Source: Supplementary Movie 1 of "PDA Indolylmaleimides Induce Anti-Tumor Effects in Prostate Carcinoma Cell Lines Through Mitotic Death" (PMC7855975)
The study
The authors test two synthetic indolylmaleimide compounds, PDA-66 and PDA-377, on two human prostate carcinoma cell lines (PC-3, LNCaP) and one canine line (CT1258), comparing the responses of the human and dog cells.

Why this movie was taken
It is the negative control for the PC-3 series. Human PC-3 cells were seeded in a 96-well plate (10,000 per well), left to attach, then given only the solvent DMSO (0.1%) with no compound. Single panel, transmitted light, greyscale; no stain or fluorescent marker. The printed clock (top right) runs from 0 to 3 days (72 h). The methods say one image every 15 min, but 361 frames over 72 h would be about 12 min apart. Scale bar 250 µm. The frames carry no cell line or treatment label; the identification rests on the file number and the supplement list, whose numbering differs from the main text.

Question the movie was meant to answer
How do PC-3 cells look and behave over three days when given solvent alone, as a reference for the treated wells?

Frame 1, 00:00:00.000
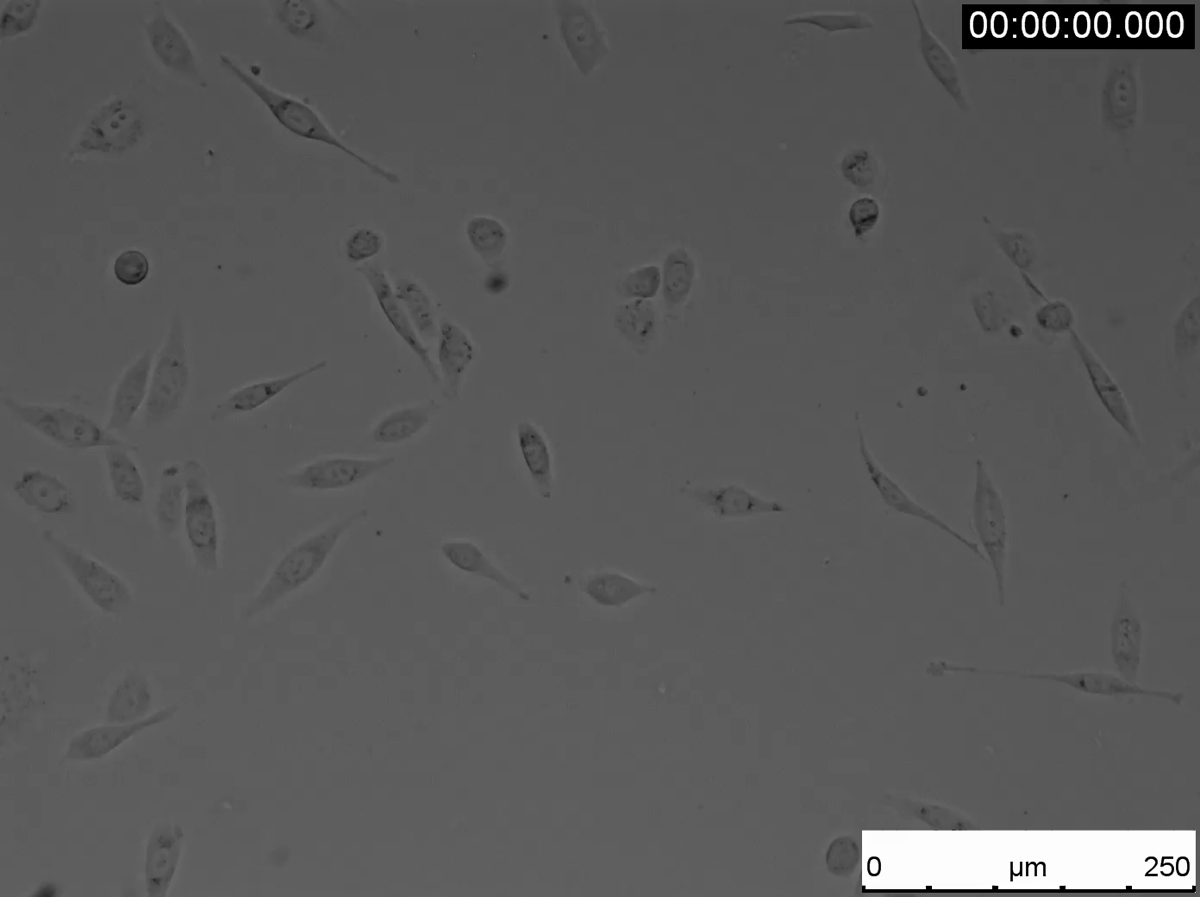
These are, according to the file listing, human PC-3 cells, a prostate carcinoma line derived from a bone metastasis. PC-3 cells grow without androgen, lack functional p53 and PTEN, and migrate readily as single cells. Actin pushes their leading edges forward, adhesions grip the plastic, myosin retracts the rear, and microtubules support the long shape and build the spindle at mitosis. In culture they usually double in a day or somewhat longer, so solvent alone should leave room for a few divisions over 72 h. This well sets the baseline of motility, division and spontaneous death against which PDA-66 and PDA-377 will be judged.

At the start the population is attached, spread and sparse: roughly fifty cells with much free substrate between them. Most are spindle-shaped and polarised, and some extend thin processes, the longest cell reaching nearly 200 µm end to end. Their weak adhesion to one another shows in the loose groups, which form no epithelial sheet. Many flat cells show an oval nucleus with nucleoli, so these are in interphase. A few are compact and round; they could be entering mitosis, poorly attached or dying, and a single unstained frame cannot decide which.

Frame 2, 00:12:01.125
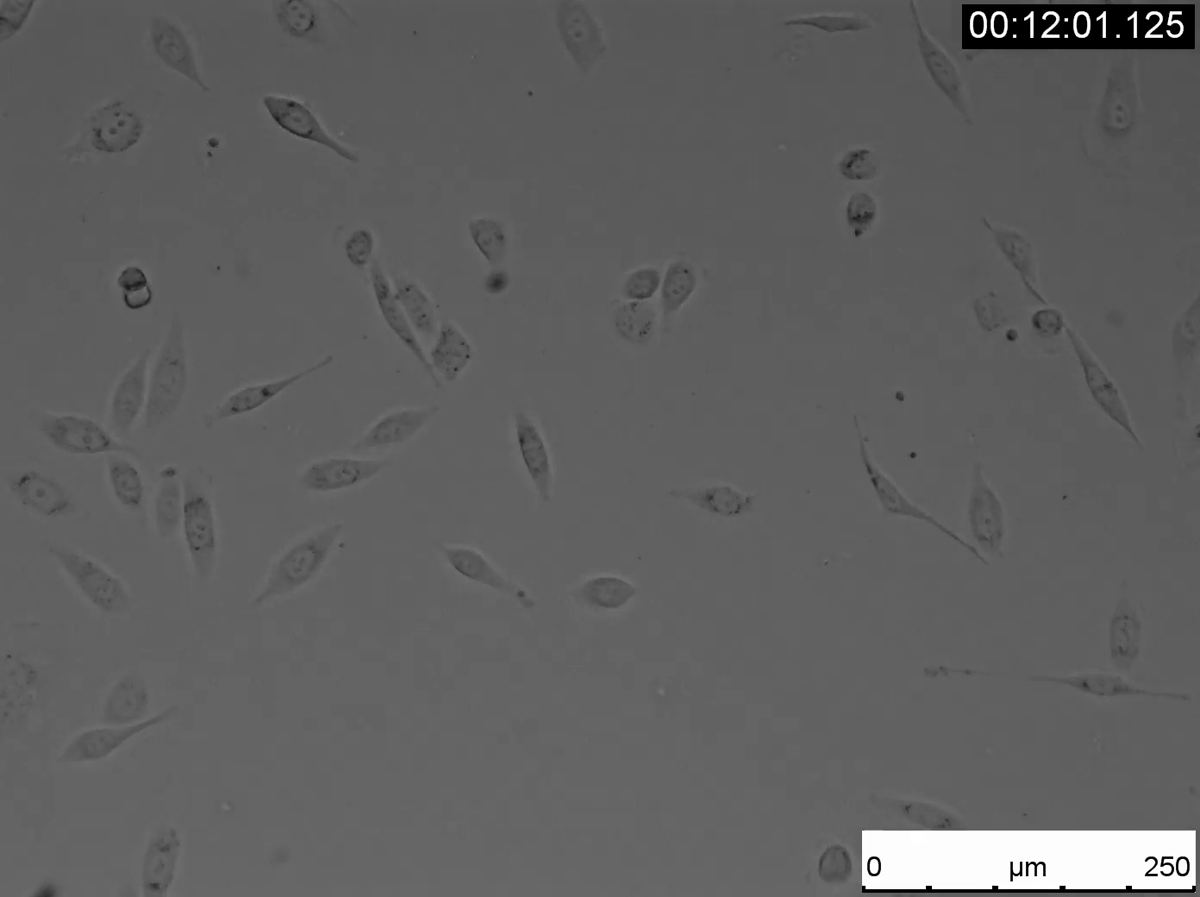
The rounded cell at the left has become two tightly apposed lobes within 12 minutes, the speed expected if a metaphase cell separates its chromosomes and an actomyosin ring pinches it in two. That favours mitosis for this cell, one of the compact cells left open earlier. The lobes look unequal, however, one dark and the other pale with a dark rim. Daughters at different heights could look like this, but so could a large bleb on a dying cell; respreading as two cells would settle it.

Interphase cells meanwhile remodel their processes. A long spindle cell at the upper left draws in both ends, shortening from about 165 to 85 µm while its body stays nearly in place. Adhesions at the tips have probably released, letting myosin pull the processes in; this could be repolarisation or early rounding for mitosis. Most other cells shift by only a few micrometres, and the longest cell remains extended.

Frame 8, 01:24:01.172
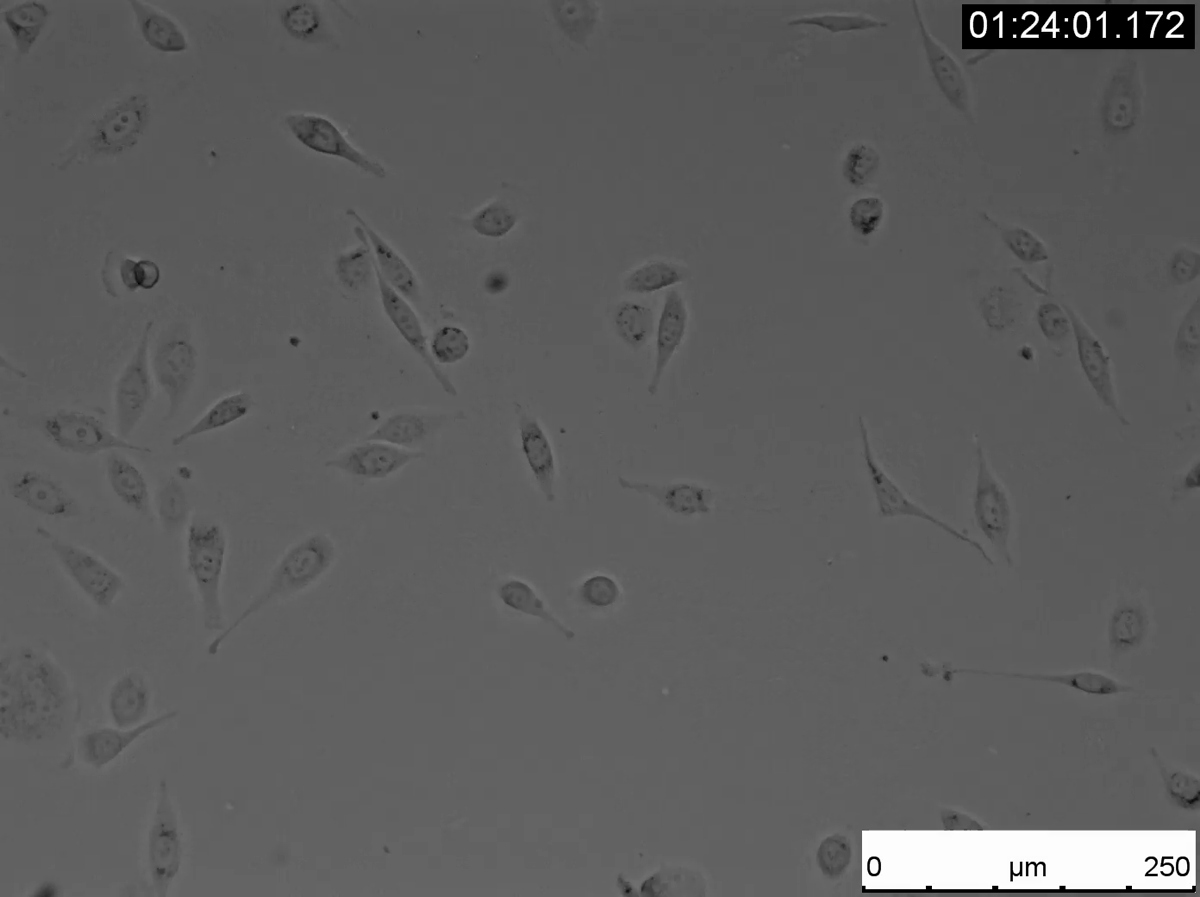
The dark two-lobed cell at the left now has strong evidence for division: at 0.8 h its lobes lie side by side as two equal spheres, and as they tumble over each other one rests against a thin, pale crescent of lamella. A daughter re-forming adhesions after cytokinesis would do this, whereas a bleb would not be expected to match the other lobe or spread; both lobes must still flatten. Near the centre, a spindle cell withdraws its tips within about 24 minutes and stays smooth and round for roughly 48 more. Its nucleus and nucleoli remain visible inside the sphere, so it has probably only let go of the substrate in interphase; a mitotic cell would have broken its nuclear envelope down.

Rounding alone is therefore not proof of mitosis. A neighbouring spindle cell contracts to a compact oval and re-extends within about 24 minutes without dividing. Elsewhere, a cell extends a process toward the lower left, then retracts its opposite tail and advances about 30 µm, the cycle of mesenchymal crawling. The spindle cell that shortened earlier has not rounded, which favours repolarisation. No wave of death is visible.

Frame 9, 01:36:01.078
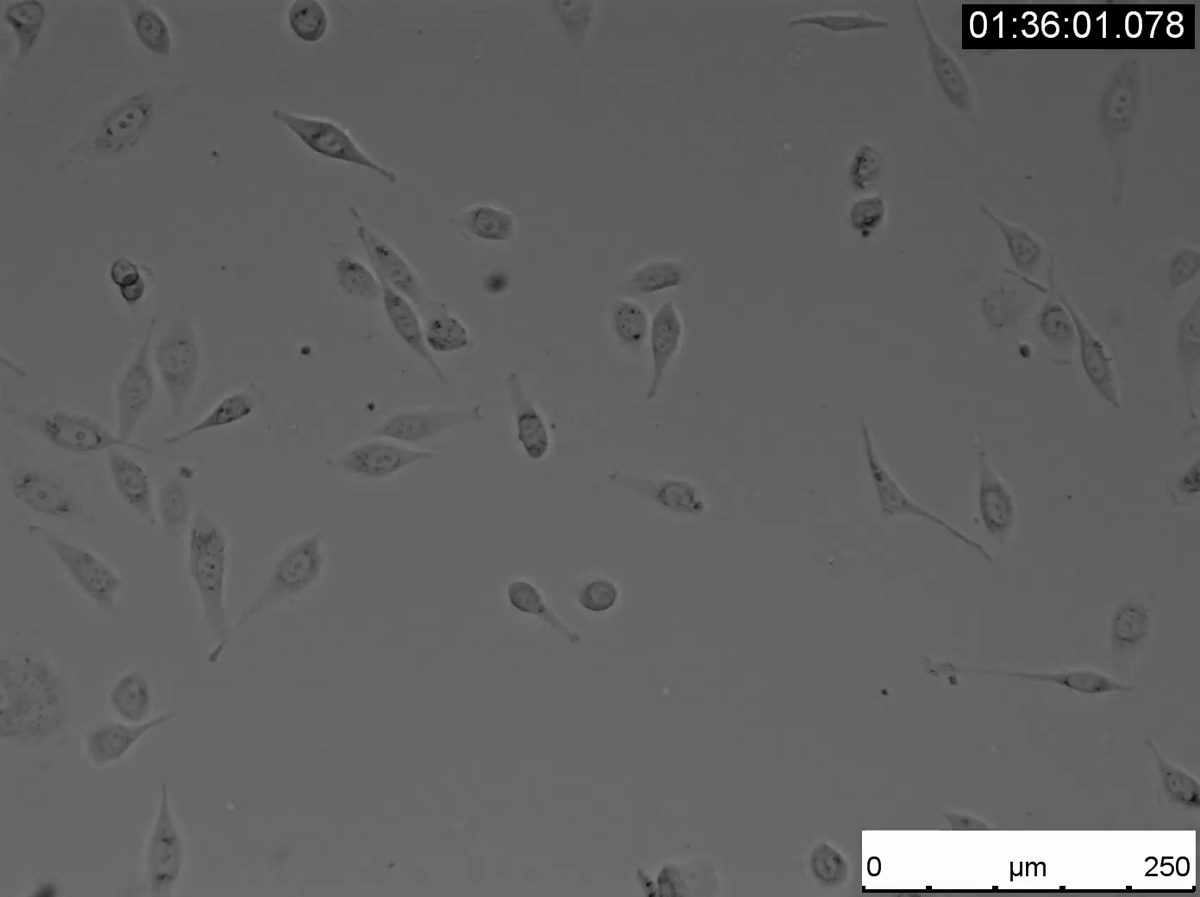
The dark two-lobed cell still behaves as a pair of sisters that have not yet flattened: its two rounded, similar-sized lobes have swung round and overlap, and the pale lamella has shrunk within 12 minutes to a thin crescent on one side. Early protrusions often fail before adhesions stabilise them, so this is probably a brief retraction; a blebbing or detached cell is less likely, given the equal lobes.

Other cells change shape in both directions. The compact, granular cell beside the long spindle pair flattens into an angular outline, probably as new adhesions let actin push its edge outward; it has not visibly divided. At the top edge, another cell draws in its process and rounds, a candidate for mitosis. The smooth central cell, now round for about an hour, shows no furrow and keeps its nucleus.

Left of centre, a spindle cell advances upward roughly 25 to 30 µm, widening its leading process while its rear becomes blunt, as expected when rear adhesions release and myosin contracts. The upper-left spindle cell lengthens at both tips, further favouring repolarisation over mitotic rounding.

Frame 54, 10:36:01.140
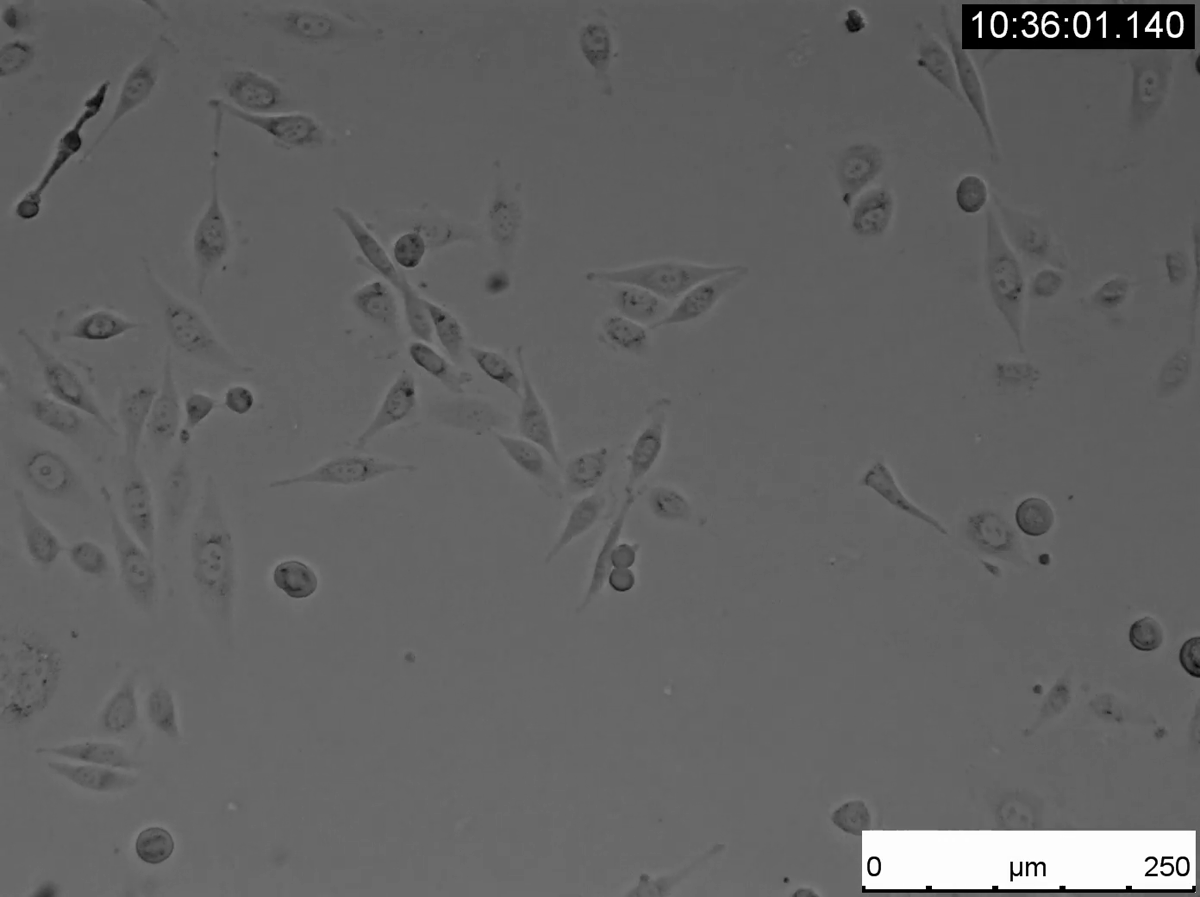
The population is now dividing: at least ten cells split in nine hours, and most respread as pairs. The dark two-lobed cell proves its division: one daughter stretches into a spindle by 3.2 h, the other flattens beside it by 4.0 h. Its neighbour gives the whole sequence, flat at 2.2 h, round by 2.8 h, two spheres at 3.6 h and flat daughters by 4.2 h, so rounding, cytokinesis and re-adhesion fit within about two hours. The upper-left spindle cell rounds by about 2.6 h, becomes two equal spheres by 4.4 h and two flat cells by 6 h, so its earlier shortening was repolarisation, with mitosis soon after. At lower left two sisters now lie parallel as spindles.

The smooth central cell keeps a nucleus until about 8.2 h, then tightens into a plain sphere and cleaves into two equal daughters at 10.4 h. Its early rounding was interphase retraction and its true mitosis took about two hours. Two other round cells persist for four to five hours, longer than a typical mitosis, so rounding is an imperfect mitotic count even in solvent.

At the upper-left edge, a spread cell contracts into a dense, beaded strand, probably degenerating while its ends still grip. Such losses are few.

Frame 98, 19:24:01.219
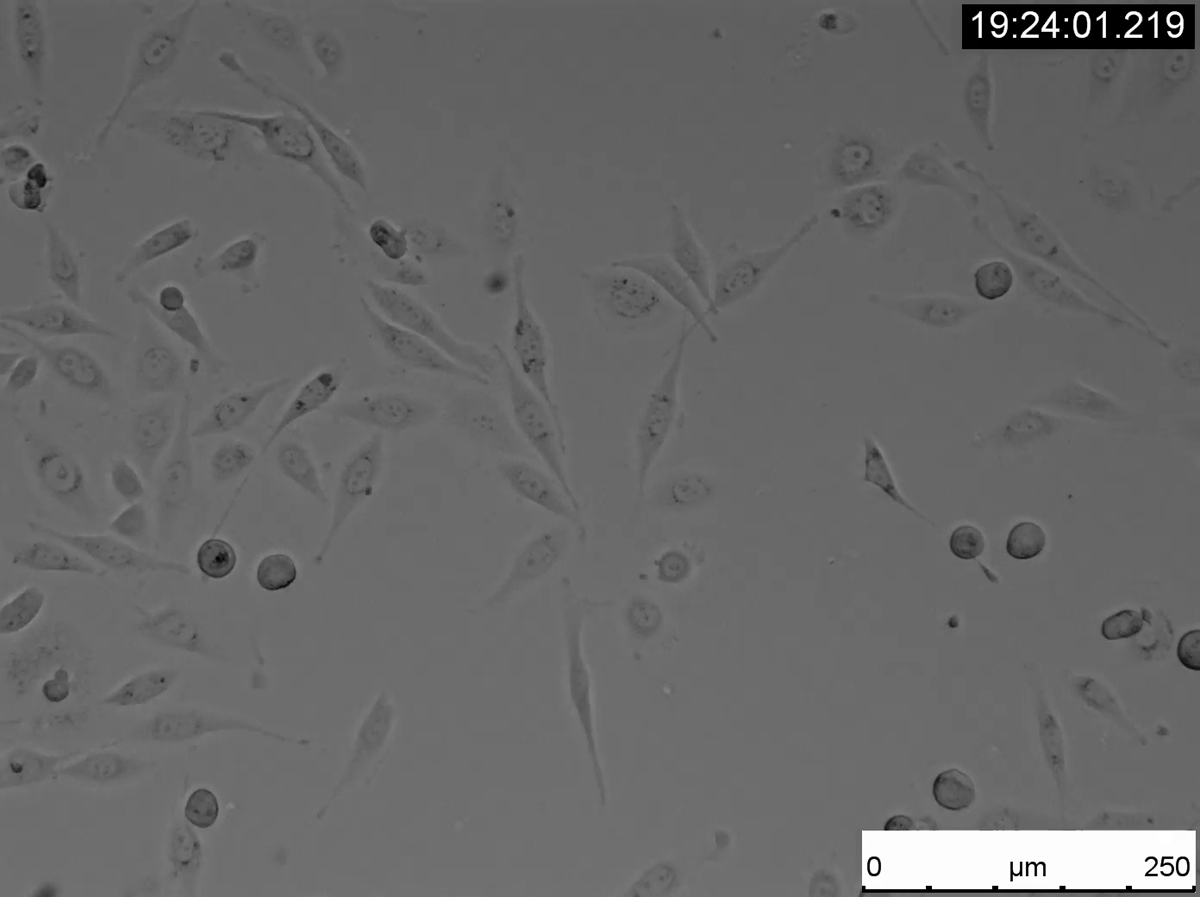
The population keeps dividing and dispersing in solvent. An upper-left cell completes a clear division: it is round at 13.6 h, two spheres at 15 h and two attached spindles by 16.4 h, so rounding, cytokinesis and respreading fit within a few hours. The two daughters of the smooth central cell flatten within about an hour and settle as pale, barely spread discs, each with its own nucleus, which confirms that division. Meanwhile a spindle cell crawls from the central group into free substrate, covering roughly 200 µm at about 25 µm/h.

Other roundings do not resolve. A broad flat cell at left rounds by 16.4 h and stays round for at least three hours beside a neighbour that is round throughout, suggesting mitotic delay or lost adhesion. A very large granular cell at the left edge rounds by 15 h, blebs violently at 18 h, then leaves a flat granular area with small dark lobes; failed mitosis with respreading or death could explain this.

The beaded strand collapses into fragments, supporting degeneration.

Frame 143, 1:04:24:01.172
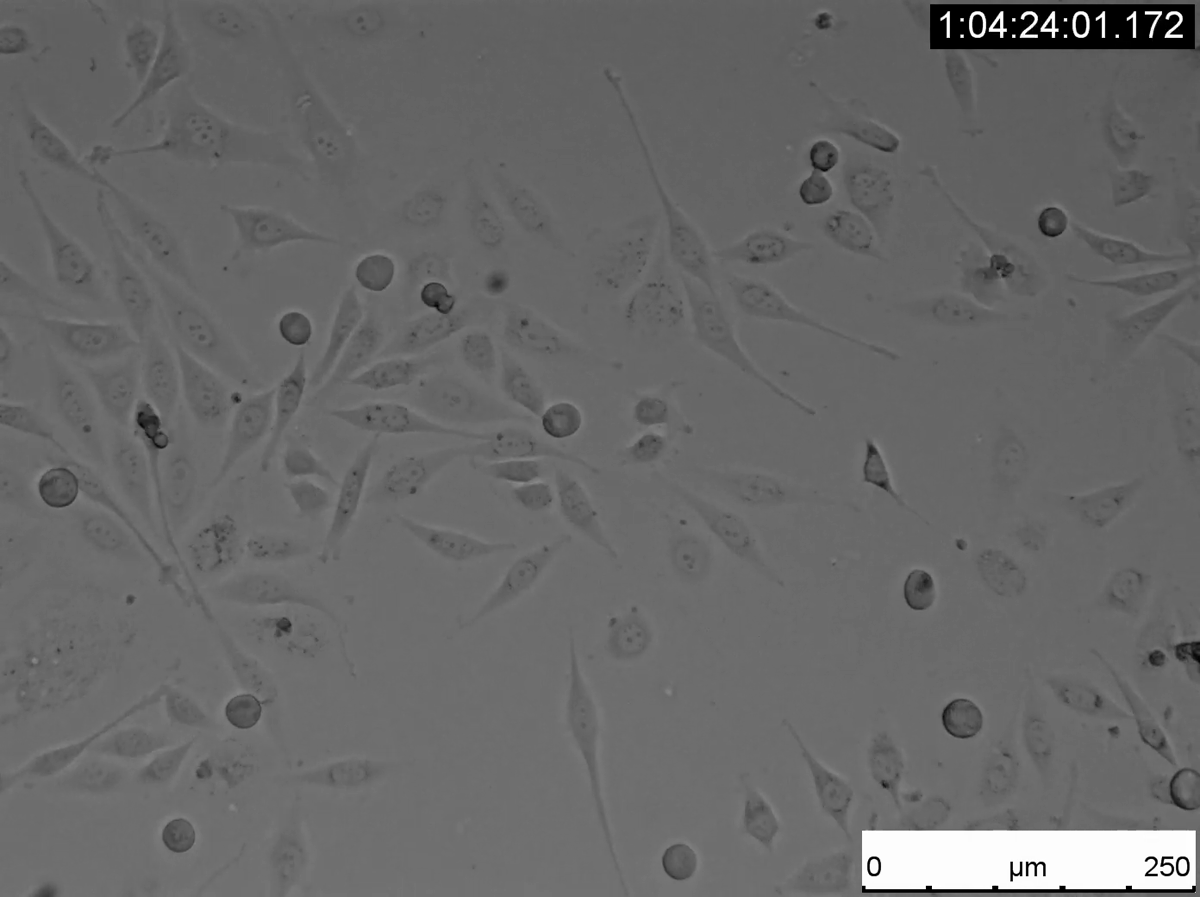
Dividing PC-3 cells keep adding spindles under solvent, so the left half is becoming crowded, with cells aligned side by side. Two small spheres beside the left group at 26.8 h are already flattening by 28.4 h. Another round cell at 25.4 h becomes two ovals by 26.8 h, then parallel spindles, so successful daughters re-adhere quickly.

A second group follows a slower route. At least three cells already round at 19.4 h stay round for several more hours, some blebbing, then flatten with no clear pair of daughters. In the left pair, the cell that rounded near 16 h blebs at 26 h and becomes one granular, spread cell; its neighbour, round since before 6 h, blebs at 24 h and leaves a flat area with dark lobes. Prolonged mitotic arrest ending in slippage or failed cytokinesis probably explains this, though temporary detachment or death could too.

The large left-edge cell now forms a granular sheet roughly 100 µm wide, favouring respreading, perhaps as a polyploid cell, over death. Failed divisions may therefore belong to this baseline.

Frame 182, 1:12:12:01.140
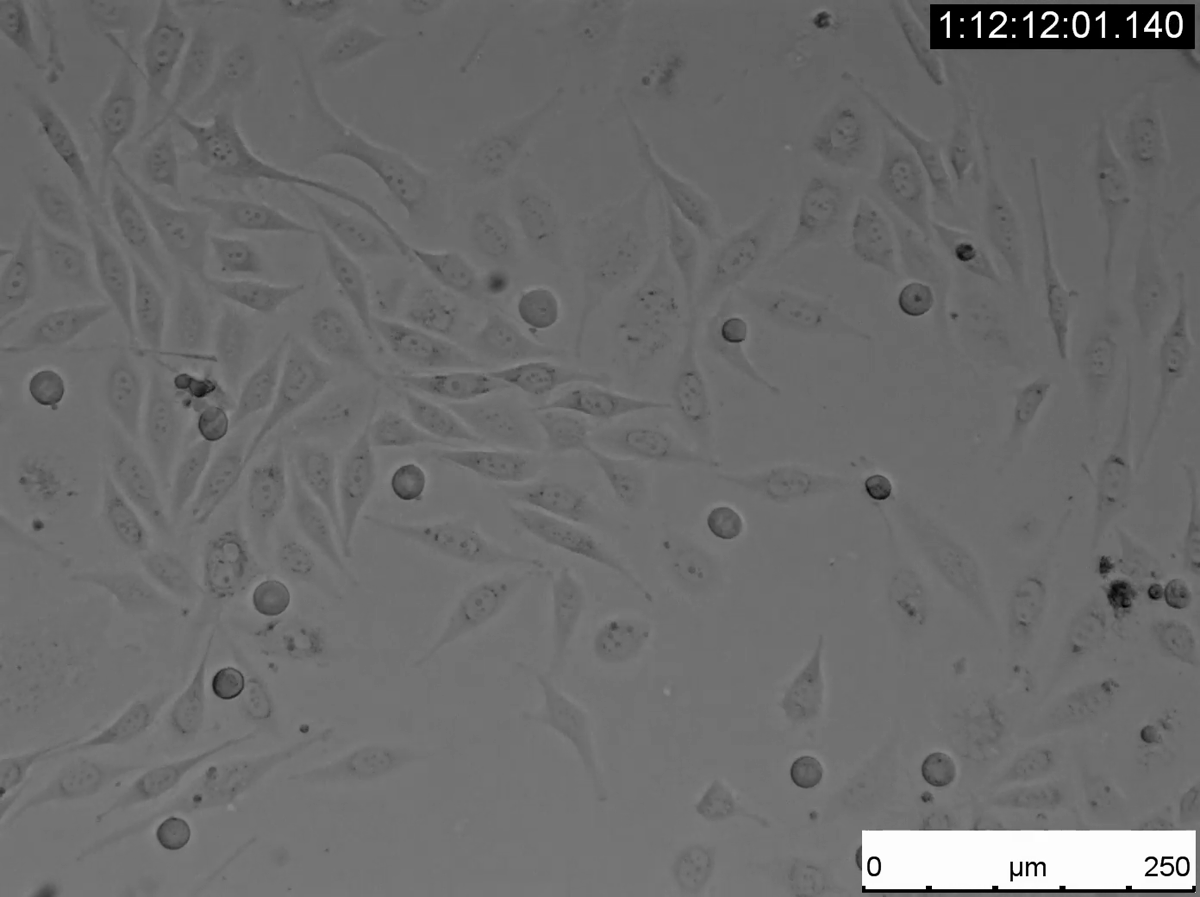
The PC-3 population is still growing under solvent, by rapid divisions that fill the free substrate with overlapping, aligned spindles, now also toward the upper right. The two touching spheres there are flattened, spread cells by 29.6 h, and two spheres below the central group at 34.8 h have given way to attached cells by 36.2 h, so successful daughters still re-adhere within one to two hours.

The slower route recurs on the right. A dark round cell collapses between 29.6 and 31 h into a ragged, granular body that gradually spreads as one cell. A larger neighbour, round until at least 32.4 h, is a thin granular patch by 33.6 h. Neither yields visible daughters, again favouring mitotic slippage or failed cytokinesis, though unstained cells cannot prove it. Two lower-left cells remain round all 7.8 h, too long for ordinary mitosis.

A small dark triangular cell withdraws its tail and shrinks into a dense ball, probably dying. Dark fragments cluster at the right edge, so background death persists but remains local.

